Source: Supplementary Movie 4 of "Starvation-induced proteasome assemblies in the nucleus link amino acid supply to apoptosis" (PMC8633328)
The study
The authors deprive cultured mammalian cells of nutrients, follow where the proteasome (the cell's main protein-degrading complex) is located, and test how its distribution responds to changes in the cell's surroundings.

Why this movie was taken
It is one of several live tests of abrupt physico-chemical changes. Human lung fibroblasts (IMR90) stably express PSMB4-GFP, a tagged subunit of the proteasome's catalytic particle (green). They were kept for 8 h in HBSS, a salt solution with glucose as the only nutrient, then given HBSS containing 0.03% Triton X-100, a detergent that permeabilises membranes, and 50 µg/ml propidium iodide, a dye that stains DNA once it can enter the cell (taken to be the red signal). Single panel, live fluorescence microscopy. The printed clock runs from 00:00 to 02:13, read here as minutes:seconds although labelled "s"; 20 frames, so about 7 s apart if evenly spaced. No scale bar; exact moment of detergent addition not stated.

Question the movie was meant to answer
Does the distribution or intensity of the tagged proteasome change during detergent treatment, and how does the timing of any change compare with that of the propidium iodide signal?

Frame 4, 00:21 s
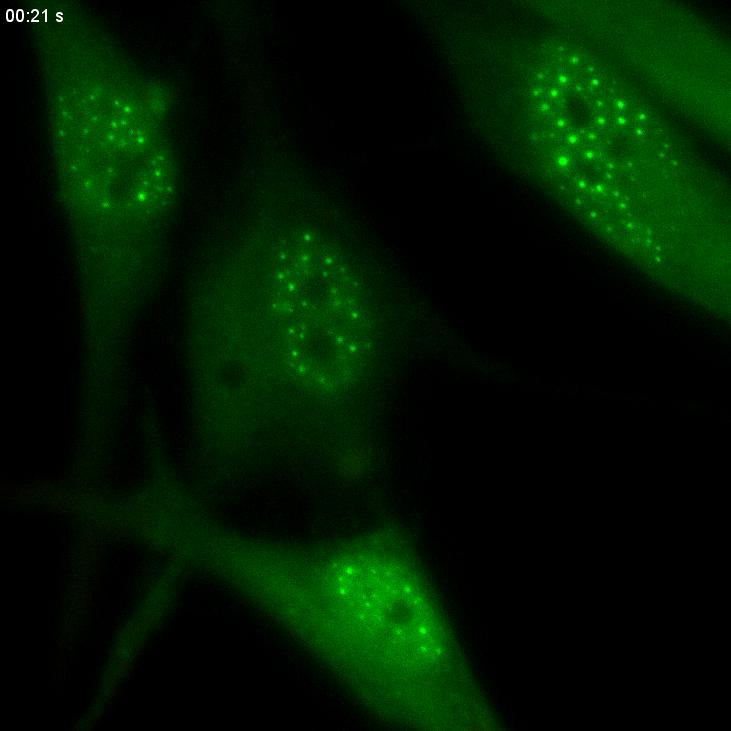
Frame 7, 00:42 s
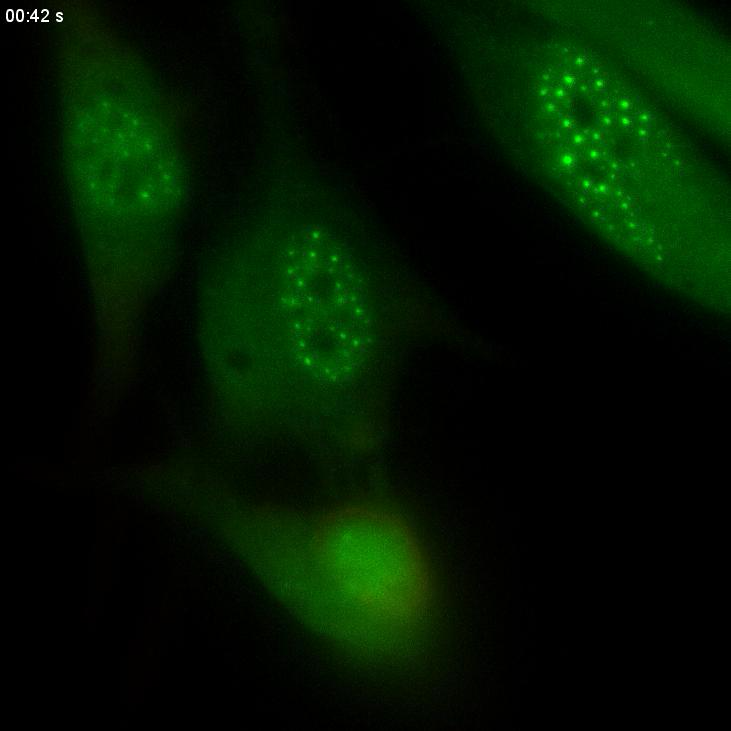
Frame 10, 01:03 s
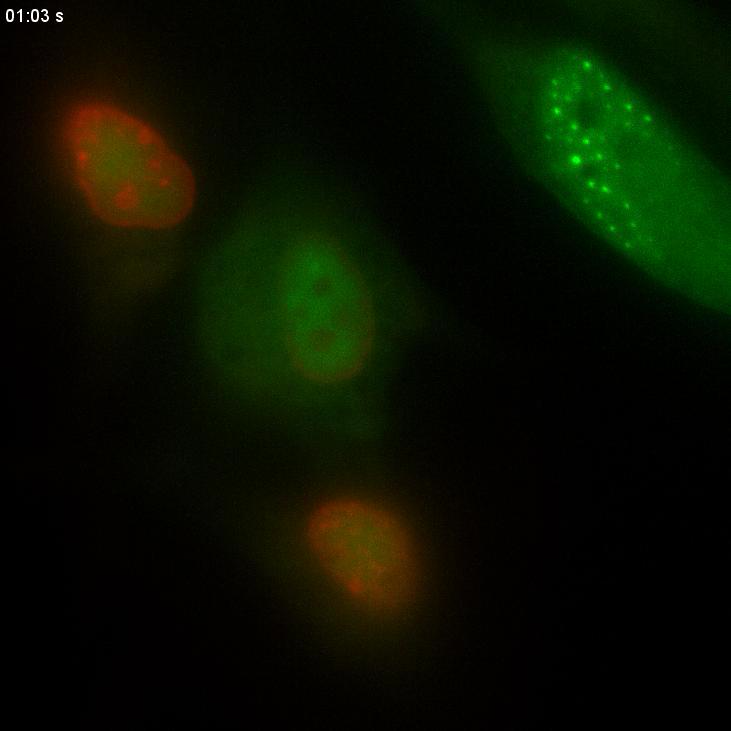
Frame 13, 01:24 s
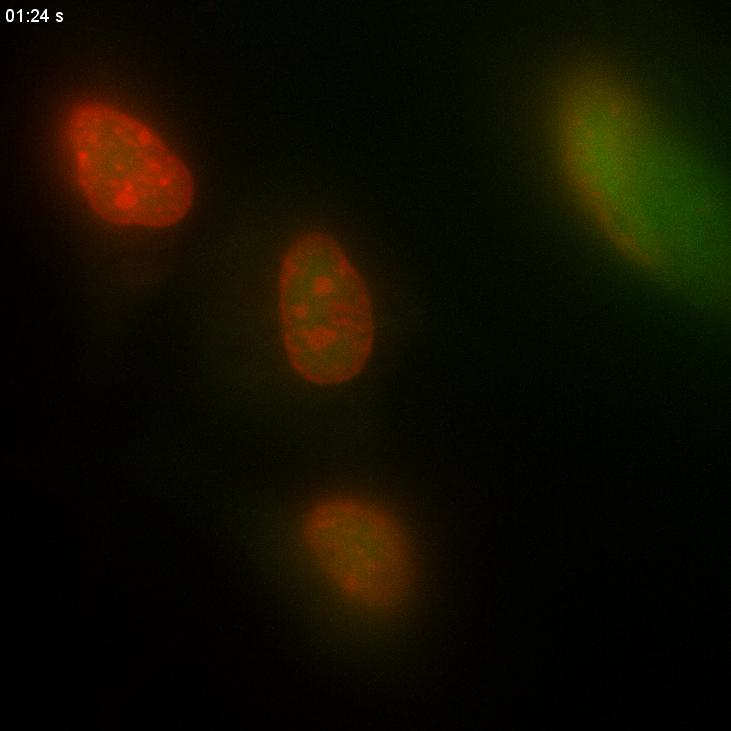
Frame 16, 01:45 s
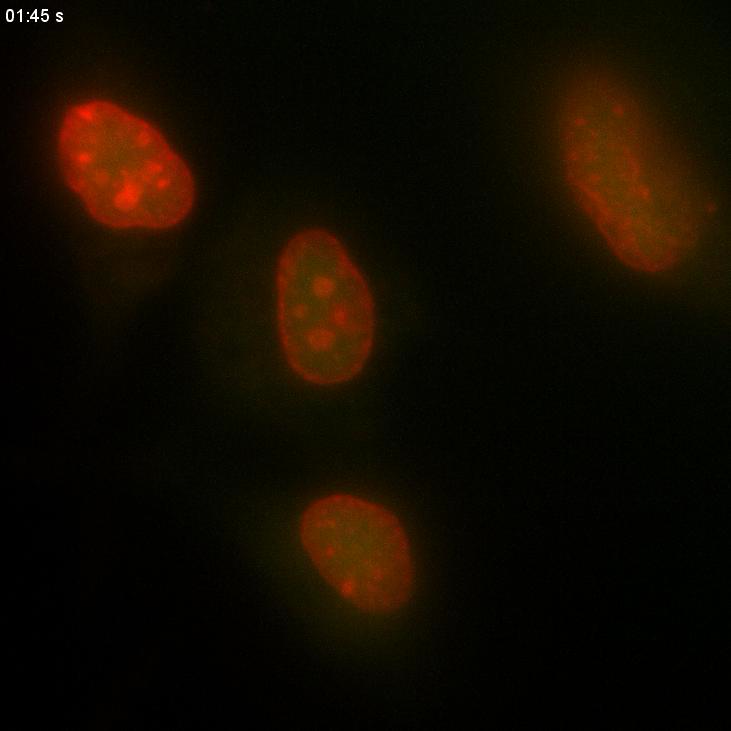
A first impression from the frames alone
Foci merge into a nucleoplasmic pool that is still full: dispersal is separable from proteasome escape. Seen: PSMB4-GFP foci dim at 49 s and are gone by 56-63 s. The nucleoli stay sharply outlined, and diffuse nuclear signal stays high until it drains from about 70 s. Dye at the nuclear rim is still weak at this point. Known: 26S proteasomes are too large to cross an intact envelope freely. Inference: the foci fail because of something small that crosses quickly (ions, ATP or metabolites, crowding agents, detergent monomers), not because proteasomes become depleted. If so, total nuclear proteasome concentration alone does not maintain the foci. Only one cell shows this without defocus.

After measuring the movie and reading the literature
Proteasome foci dissolve before proteasome leaves the nucleus
In all four scored cells of one detergent movie, bright proteasome spots in the nucleus faded into an even glow while at least about 86% of the nuclear proteasome signal was still there, which the source paper already reports for this same movie.

Starved human fibroblasts gather proteasomes into nuclear foci. Do the foci vanish under mild detergent because proteasome leaves, or do they fail first?

What is weakest comes first. Nothing here identifies the cause of dissolution, and the decisive tests (z-stacks, raw data, scaffold imaging) cannot be run on these files. My first argument against defocus also failed: artificially blurring an earlier frame removes the foci while nucleoli stay as dark as in the real frame. A stricter edge test excludes blur for 1 of 2 nucleoli. Better evidence is that the right cell keeps sharp foci while those of the central cell disappear, and that within it sharp foci sit beside places where foci have gone.

With that limit, the observation stands in 4 of 4 scored cells of this one movie. Nuclear green relative to baseline, when foci have fallen below a tenth, is about 1.00, 0.90 and 0.96 in the central, left and lower cells, with a worst case of 0.86 after bleed-through correction. The right cell loses all foci while its total stays at 1743-1847. Half-loss of foci precedes half-loss of green by about 24, 18 and 23 s in the three timed cells. The first reader's statement that only one cell shows this is too narrow.

Dye timing needs a narrower statement. Half of the focus signal goes before dye reaches 10% of its plateau in 3 of 3 cells, but the last of the foci and the first clear dye arrive together, within one or two 7 s frames. Late green contains dye bleed-through.

In hexanediol, 3 of 3 nuclei lose foci while losing 2-9% of green. In hypotonic buffer, 2 of 2 nuclei lose and regain foci; however, green falls by 21% and 46%, and only one nucleus shows foci returning without a rise in total. That one supports the statement that proteasome amount alone does not maintain foci; the other is inconclusive.

The mechanism 'something small that crosses quickly' is permitted, not shown. Dilution, direct detergent action and early loss of RAD23B or ubiquitin remain.

The paper already says it: foci become diffuse before overall PSMB4-GFP falls and dye enters, they dissipate in the nucleus rather than being expelled, digitonin does the same, and rapidly changing physico-chemical conditions are to blame. The movie's legend says so too. Figures 5 and 6 were viewed; Supplementary Fig. 6 could not be opened.

Verdict: real, in this movie, and already the authors' conclusion. New here are per-cell numbers and two cautions about the dye.

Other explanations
(1) Defocus by individual cells lifting. For: nucleolar depth alone cannot exclude it, 1 of 2 nucleolar edges is compatible with blur, and lower and right cells do defocus late. Against: 1 of 2 edges sharper than blur allows, sharp foci persist next to vanished ones in the right cell, and foci never reappear on later refocus at frame 16 (by then the pool has drained, so weak). About 8% as main cause.
(2) Depletion first. Against: only 0-14% lost when foci are <10%. A sharp threshold in concentration could still act in the left cell. About 7%.
(3) Swelling or dilution without loss of total: outline area shows no growth in frames 7-10 but is noisy; height is unseen. 20% as the trigger.
(4) Early loss of a small scaffold or ubiquitin: 20% as the trigger, untested.
(5) Direct hydrophobic disruption by detergent: 20% as the trigger; hexanediol does the same, but hypotonic buffer shows detergent is not required.
(6) Bleaching: under 2%; loss is asynchronous between cells in one field. Trigger probabilities (3)-(5) are sub-cases and overlap with the 55% above.

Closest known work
Nearest: PMC8633328, the source (opened): same observation, same movie, nearly the same inference. Left as new: only the numbers per cell, the faint dye onset coincident with focus collapse, and the bleed-through warning. PMC8467775 (opened at keyword passages): nuclear 26S foci under hyperosmotic stress in HCT116, reversible in isotonic medium, blocked by E1 inhibition; differs in stress and has no escape timing in passages read. PMC11920827 (opened at keyword passages): yeast cytoplasmic proteasome condensates dissolve on glucose return; different compartment. PMC7948595 and PMC7898662 (search openings only): hexanediol side effects, a caution for Movie 5.

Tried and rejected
Otsu masks that swallowed cytoplasm; a script with no output, replaced by a check. My first argument that stable nucleolar darkness excludes defocus failed its own blur control and is withdrawn. My earlier exclusion of the right cell as unscored is replaced by a fixed-mask score. Movie 5 right nucleus under adaptive mask shrank; fixed mask gives -2%. Movie 6 second nucleus: total 431 to 231 during dissolution and 228 to 297 during recovery with a change of blur, so it is inconclusive and counts against the 'total unchanged' claim. Movie 6 main nucleus lost 21% (1673 to 1319, frames 2-12) while its ring fell 29%. Outline-area test for swelling too noisy. Frame 1 of Movies 5 and 6 is displayed differently and was not used as baseline.

